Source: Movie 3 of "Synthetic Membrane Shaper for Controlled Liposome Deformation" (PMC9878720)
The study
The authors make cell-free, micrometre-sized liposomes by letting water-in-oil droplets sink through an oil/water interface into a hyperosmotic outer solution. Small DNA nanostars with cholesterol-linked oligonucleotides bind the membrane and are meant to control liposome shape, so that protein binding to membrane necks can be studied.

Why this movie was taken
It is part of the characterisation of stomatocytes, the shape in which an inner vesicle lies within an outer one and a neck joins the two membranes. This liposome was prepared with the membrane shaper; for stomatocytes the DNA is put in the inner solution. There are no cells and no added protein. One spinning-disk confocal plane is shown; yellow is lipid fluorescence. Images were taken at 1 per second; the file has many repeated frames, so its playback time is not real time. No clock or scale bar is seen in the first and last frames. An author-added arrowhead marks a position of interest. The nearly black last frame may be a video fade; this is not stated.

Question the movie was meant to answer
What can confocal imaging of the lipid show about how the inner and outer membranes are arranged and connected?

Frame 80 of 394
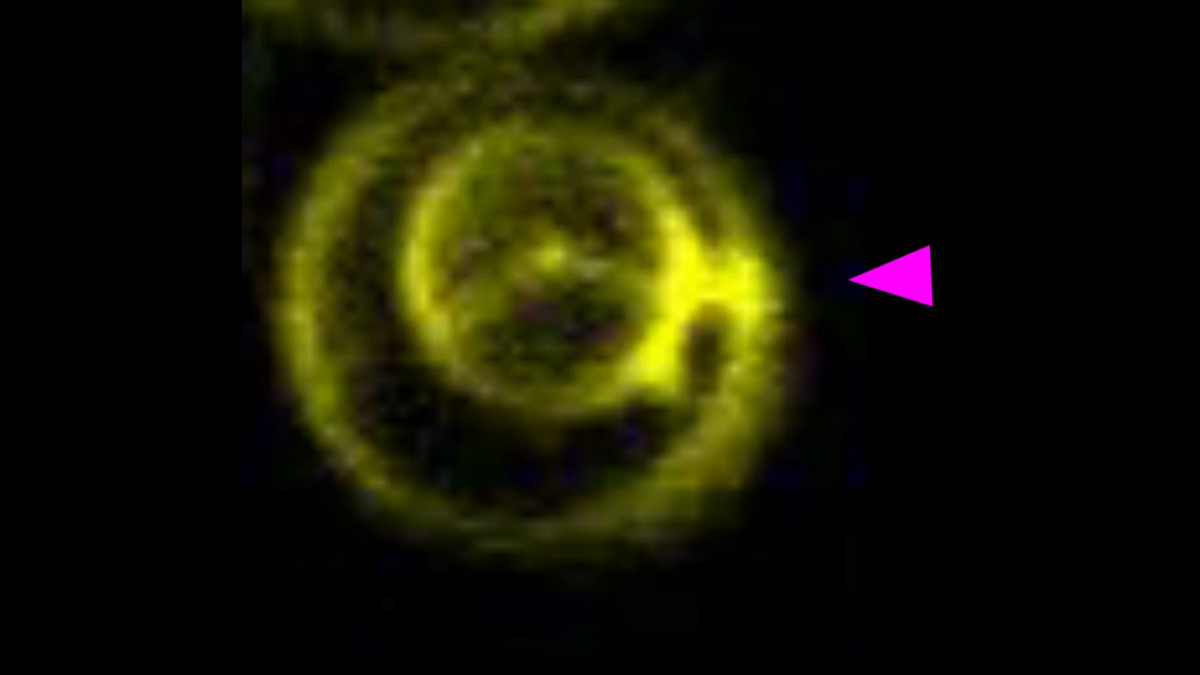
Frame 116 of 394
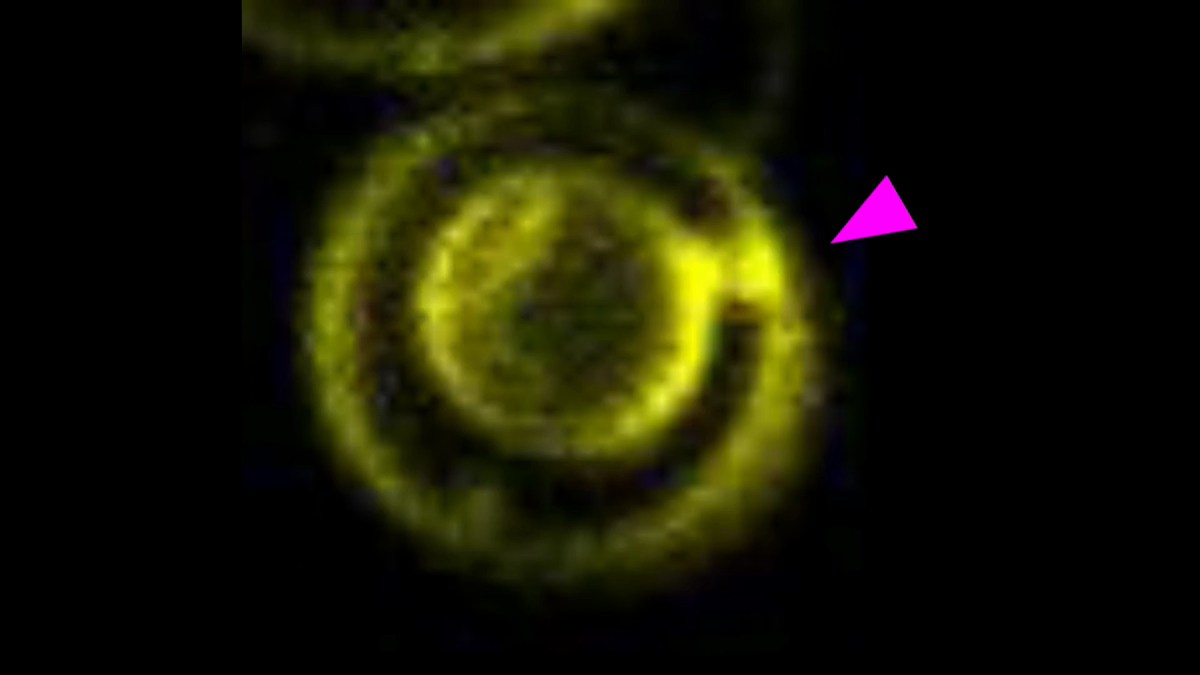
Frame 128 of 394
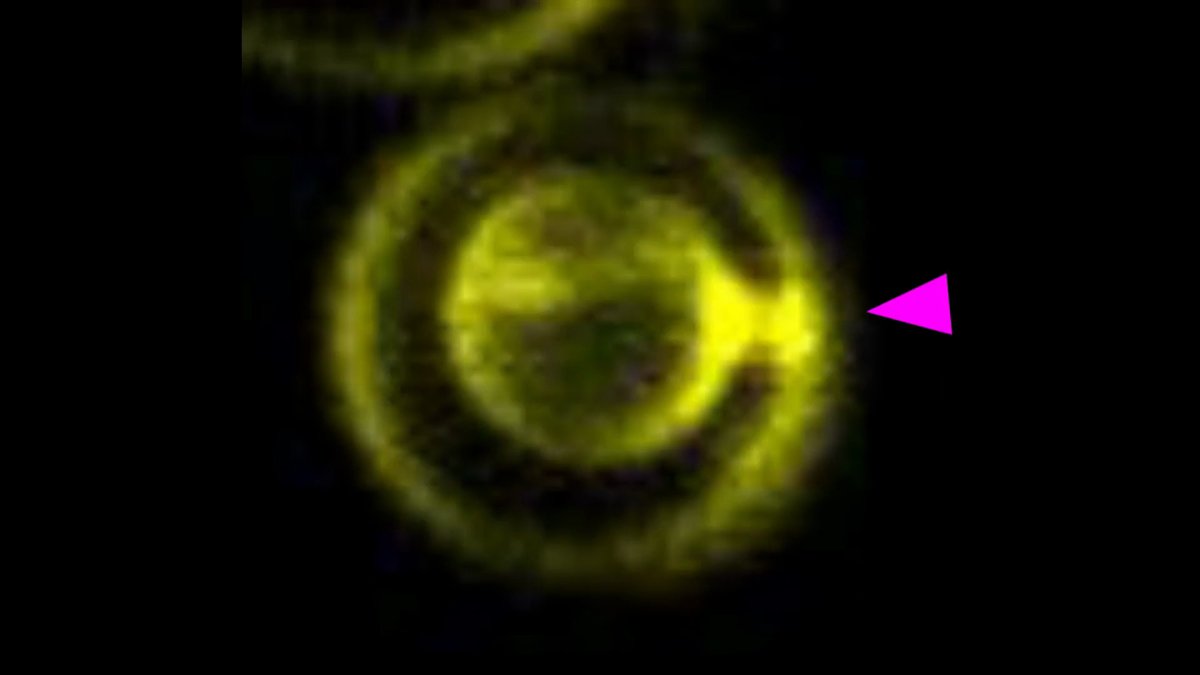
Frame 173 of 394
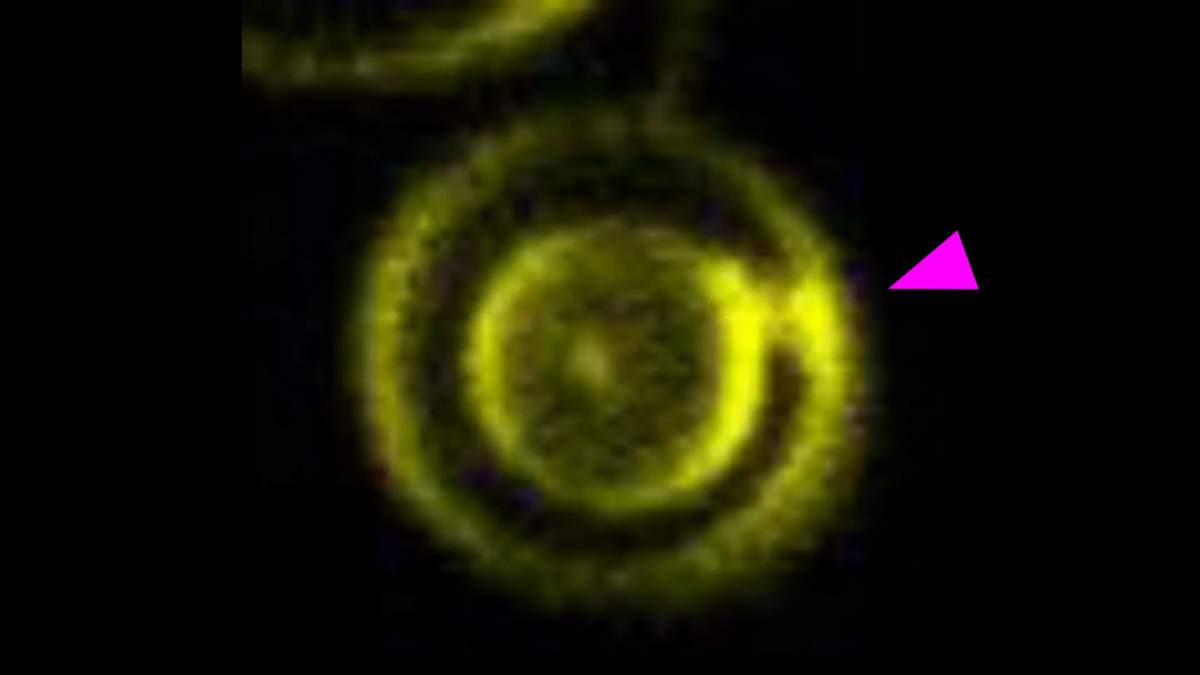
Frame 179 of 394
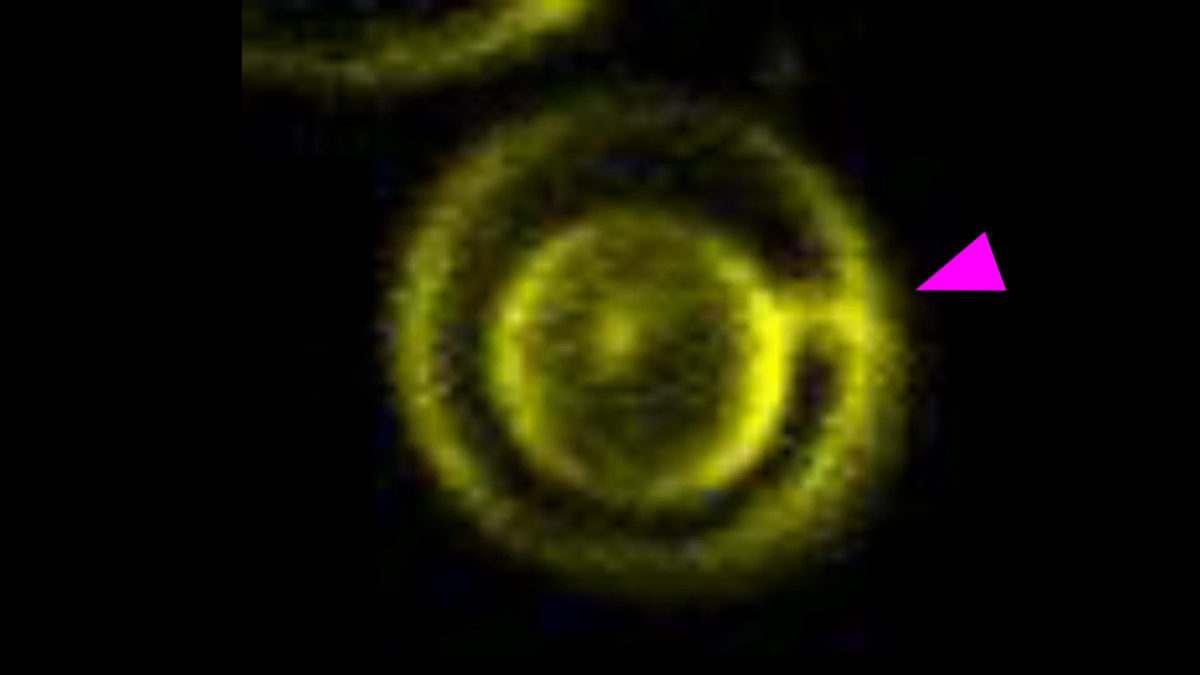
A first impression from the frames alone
The neck spans a visible lumen gap as a short, length-variable tether, not a point junction between touching membranes. Seen: the bridge crosses clear dark lumen. By eye it is longer at 179 and 225-247 than at 80-128, and the inner membrane is not always closest to the outer one at the neck (50-57). At 179 it looks like a thin straight strand with flared ends. Established: in simple bending-energy models, a limiting stomatocyte has the inner sphere touching the outer one at a tiny neck of negligible length. Inference: a drawn-out neck suggests a tubular segment that can take up or release membrane, perhaps stabilised by lumen-side nanostars, or pulled out by motion of the inner compartment. This matters for the study because a tube and a catenoid-like neck offer different curvature to neck-binding proteins.

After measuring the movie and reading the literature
A visible stalk, already reported, links nested membranes
In one liposome the inner and outer membranes stay apart and are joined by a bright stalk, which the authors already call a rare elongated neck; its apparent length changes over seconds, but tilting of the stalk out of the imaged plane could explain that.

A stomatocyte is a membrane folded in on itself: an inner sphere hangs in an outer one and the two join at a neck. In the simplest case the spheres touch and the neck has almost no length. Does this liposome instead show a neck that crosses open lumen and changes length?

What cannot be tested comes first. There is one vesicle and one focal plane, with no nanostar channel, no nanostar-free long neck and no bleaching of this vesicle. True length, hollowness, nanostar support and membrane storage stay open.

The span is real. At the authors' arrowhead, the fitted rims are more than one blur width apart in 92 of 92 marked images, and the bridge outshines windows of the same width elsewhere in 92 of 92. It also outshines lumen of equal gap in 81 of 81 images, so blur of nearly touching rims is ruled out. In Movie 7, the one comparable stomatocyte, the protein-marked neck sits where the rims touch.

The length change is real in projection only. Gaps are about 72-75 px at frames 80-172, about 90 px at 173-270 and 74 px at 290-330, with 5 px noise. The bridge is often away from the narrowest gap. But it dims as the gap grows, even after lumen correction (-0.67), and vanishes from the plane at 186-216. Both are what tilt would give. Section radii do not follow the gap, which is weak evidence against tilt.

A drawn-out neck remains the best reading. That it is one hollow tube is inferred: its width equals the blur, and its brightness, at or above the rim's, leaves room for a wider neck or extra lipid strands. Bumps on the inner rim point the same way. The paper's own count of about 40% closed stomatocytes (Figure S9) means an open neck cannot be assumed here.

The paper already says that an elongated neck was seen in a few instances, citing this movie, and that most necks were very short. The stomatocyte figures I viewed (2, 4, S1, S9-S12) do not show this vesicle or plot neck length. Outside it, PMC3211838 measured and modelled a nanotube of adjustable length joining a daughter vesicle to its mother vesicle; PMC7441142 shows short nanotubes joining inner vesicles to the host.

What is left is small: one vesicle whose neck may lengthen and shorten unaided. The paper's pore model sets neck length equal to pore diameter, which would not suit such a vesicle, but I found no sign that it was used on one. A fast z-stack with dye recovery on the same vesicle would settle it.

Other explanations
1. Tilt: the 3D neck has about constant length and only its projection, or the section through the inner sphere, changes. About 50% as the main cause of the length change, not of the span. For: one plane; the bridge is lost at 186-216 (10 images); it dims as the gap grows, also after lumen correction (-0.67). Against: gap does not follow the section radii, though near the equator radii are insensitive to small depth shifts.
2. Blur of nearly touching rims: under 5%. Equal-gap lumen elsewhere is dark (81 of 81).
3. A lumen strand, aggregate or several tubules rather than the single true neck: about 20%. For: high brightness, extra bumps on the inner rim at 65-86 and 296, bright streaks over the inner disc in 93% of images by a loose threshold; the paper finds about 40% of 171 stomatocytes closed (Figure S9b), so connection cannot be assumed for this one. Against: it keeps joining both rims in the arrow-marked images, and the authors' assignment.
4. Tube storing and releasing membrane, or nanostar-held: untested.

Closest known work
PMC9878720 (source, opened): reports this neck as elongated and rare. Left over: only its apparent length change.
PMC3211838 (opened, passages; nearest outside paper): a daughter vesicle inside a mother vesicle joined by a lipid nanotube whose length is set by their distance and whose radius depends on length, with a two-junction membrane model. Same geometry and tether idea; differs in being pipette-driven and without DNA. Left as new: at most that a free DNA-shaped vesicle may do this unaided.
PMC7441142 (opened, passages): inner vesicles joined to the host and each other by short nanotubes after local calcium; different trigger.
PMC6081385 (opened, passages): inward nanotubes under 200 nm wide after deflation; no single large inner compartment.
PMC8564416 (abstract opening only): lumenal nanotubes as area reservoirs under tension; a lead only.

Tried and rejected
First Movie 7 fit picked wrong circles in 6 of 8 frames; refitted with the inner circle confined; the two sound early fits also gave about 0. In a check, one frame with dim DynA (99) gave 0.36 outer radii at a point 104 degrees away from contact; it fell below the brightness cut and is a likely false spot.
The first arrowhead search lost arrows to cropping; redone on full frames. The brightness-based finder picked false bridges on the far side at 186-216 and weak ones before 77, which were left out; because the 74 images were selected on brightness, the "all 74 brighter" result in a check is partly circular and is replaced by the arrow test.
Before frame 77 the minimum gap falls to near zero (median 27 px at 50-77), so the membranes do sometimes come close, though away from the bridge.
The disc-streak measure uses a loose threshold and does not identify the streaks.

